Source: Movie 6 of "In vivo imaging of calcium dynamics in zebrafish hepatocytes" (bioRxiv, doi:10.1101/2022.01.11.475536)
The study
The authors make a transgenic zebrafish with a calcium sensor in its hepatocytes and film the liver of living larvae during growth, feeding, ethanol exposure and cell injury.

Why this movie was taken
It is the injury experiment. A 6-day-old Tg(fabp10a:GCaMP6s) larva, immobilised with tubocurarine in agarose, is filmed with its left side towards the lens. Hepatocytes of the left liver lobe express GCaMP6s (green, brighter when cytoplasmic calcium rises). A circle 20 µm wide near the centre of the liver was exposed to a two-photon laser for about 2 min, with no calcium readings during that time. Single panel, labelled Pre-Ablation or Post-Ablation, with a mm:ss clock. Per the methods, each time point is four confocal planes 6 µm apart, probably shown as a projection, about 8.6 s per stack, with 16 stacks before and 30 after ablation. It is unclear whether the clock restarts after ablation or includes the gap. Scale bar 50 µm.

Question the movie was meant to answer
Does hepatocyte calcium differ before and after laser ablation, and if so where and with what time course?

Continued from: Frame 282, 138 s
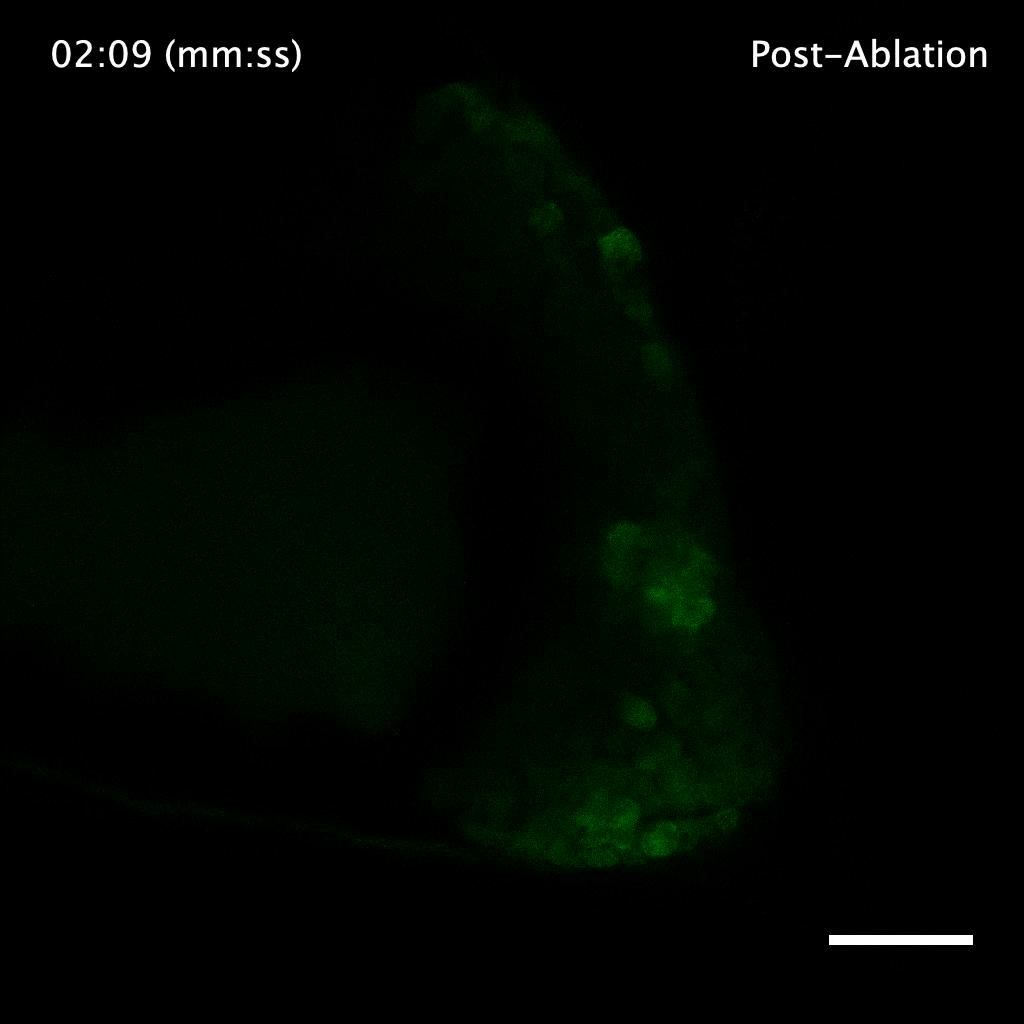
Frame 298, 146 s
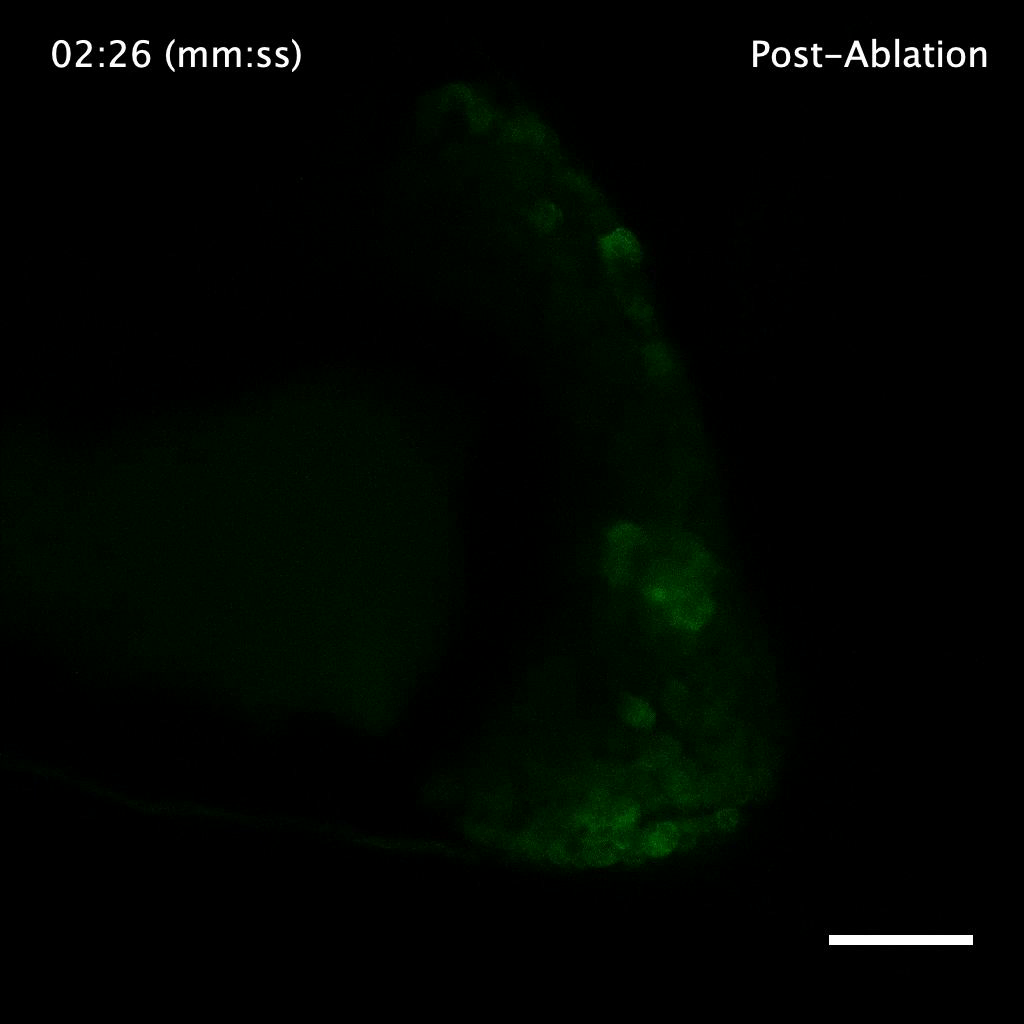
The hepatocytes beside the wound are still lowering their calcium, slowly but without a clear stop. Over 17 s on the movie's clock, GCaMP6s above rest falls by about a tenth in the patch between the target and the outer margin and by about a fifth in the former holdout cell, which is roughly the pace of the previous interval. The rounded inner cell changes least and remains visible. The oval cell and polar cluster keep their brightness, so a general dimming is not the cause. No new cell responds and no wave appears.

Signal above baseline more than two minutes into the post-injury recording fits pumps gaining slowly on a remaining leak, calcium entry or lingering ATP signalling. Dead or dying cells losing calcium-bound sensor would look similar.

The compact spot, about 5–6 µm wide, lies inside the irradiated circle and does not dim at all as its surroundings fade. It is smaller than a whole hepatocyte and does not share their recovery, so it is probably a damaged fragment holding saturated sensor, or autofluorescent debris. Its brightness should not be counted as living calcium signalling.

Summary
Hepatocytes keep cytoplasmic calcium low with pumps and can release stored calcium when ATP or IP3 signals arrive. Before injury, they stayed quiet for about two minutes on the movie's clock, without flashes or waves; a few steadily bright cells probably held more sensor or lay shallower. During ablation (38–48 s in the labels, real speed unknown), light from the targeted cells flared in one place after another and then faded from one side, leaving a rim, fitting bleaching, rupture or both.

When recording resumed (label 81 s, clock restarted at 00:00), GCaMP6s was bright in surrounding hepatocytes up to about 45 µm from the target. Calcium then fell, mostly from the edge inward: the arm cells dimmed within tens of seconds, a marginal group paused near 00:25–00:43 and reached baseline by about 01:26, and cells beside the wound declined slowly. The target itself did the reverse, filling with signal in the first 17 s. At 02:26, a dimmer patch was still above baseline and still falling. Spilled ATP or gap-junction messengers probably spread the signal, and damaged membranes probably prolonged it nearby, but neither was tested.

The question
Partly answered. Calcium clearly differs after ablation: hepatocytes around the target are dim throughout the baseline, up to 26 s (clock 02:00), and bright at 81–83 s, while the oval cell, polar cluster and distant marginal cells barely change. The response is therefore regional, extending beyond the irradiated circle but not through the lobe. The frames at 83, 99 and 146 s (clock 00:08, 00:43 and 02:26) show its recovery, fast in outlying cells and slow beside the wound, much as laser wounds in fly epidermis resolve from far to near (PMC3629559). Onset, peak and any outward wave fell in the unrecorded gap, and the last frame still shows elevated signal, so full recovery time is unknown. Each cell shows essentially one response. This is one larva without a sham-irradiated control. The first image of each recording lacks faint signal, so dim areas there cannot be compared with later ones.

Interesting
1. The irradiated circle brightened while its neighbours recovered, and a spot about 5 µm wide inside it then kept its brightness to the end. High confidence in the signal, low in the cause: tissue shifting into the gap, unbleached sensor spreading in, or debris are all possible, and the spot does not behave like a recovering cell. A calcium-insensitive reference, a membrane marker and propidium iodide would separate these.

2. The response ended sharply before the oval cell, and duration did not follow distance alone; a marginal group paused before a fast fall. Cells may differ in ATP receptors, coupling or pumping. High confidence in the limited extent at recording, low in the cause; a wider earlier wave could have been missed, and the pause was small enough to be a depth shift. Recording during ablation, with apyrase, P2 receptor blockers or connexin inhibition, would separate routes.

3. Hepatocytes beside the wound kept raised signal at 02:26 without levelling off. In fly tissue, laser-torn membranes let calcium flood in and out to undamaged neighbours through gap junctions, and many such cells survive (PMC8476025); the same may hold here. Moderate confidence in persistence, low in cell fate. Imaging for hours would distinguish recovery from death.

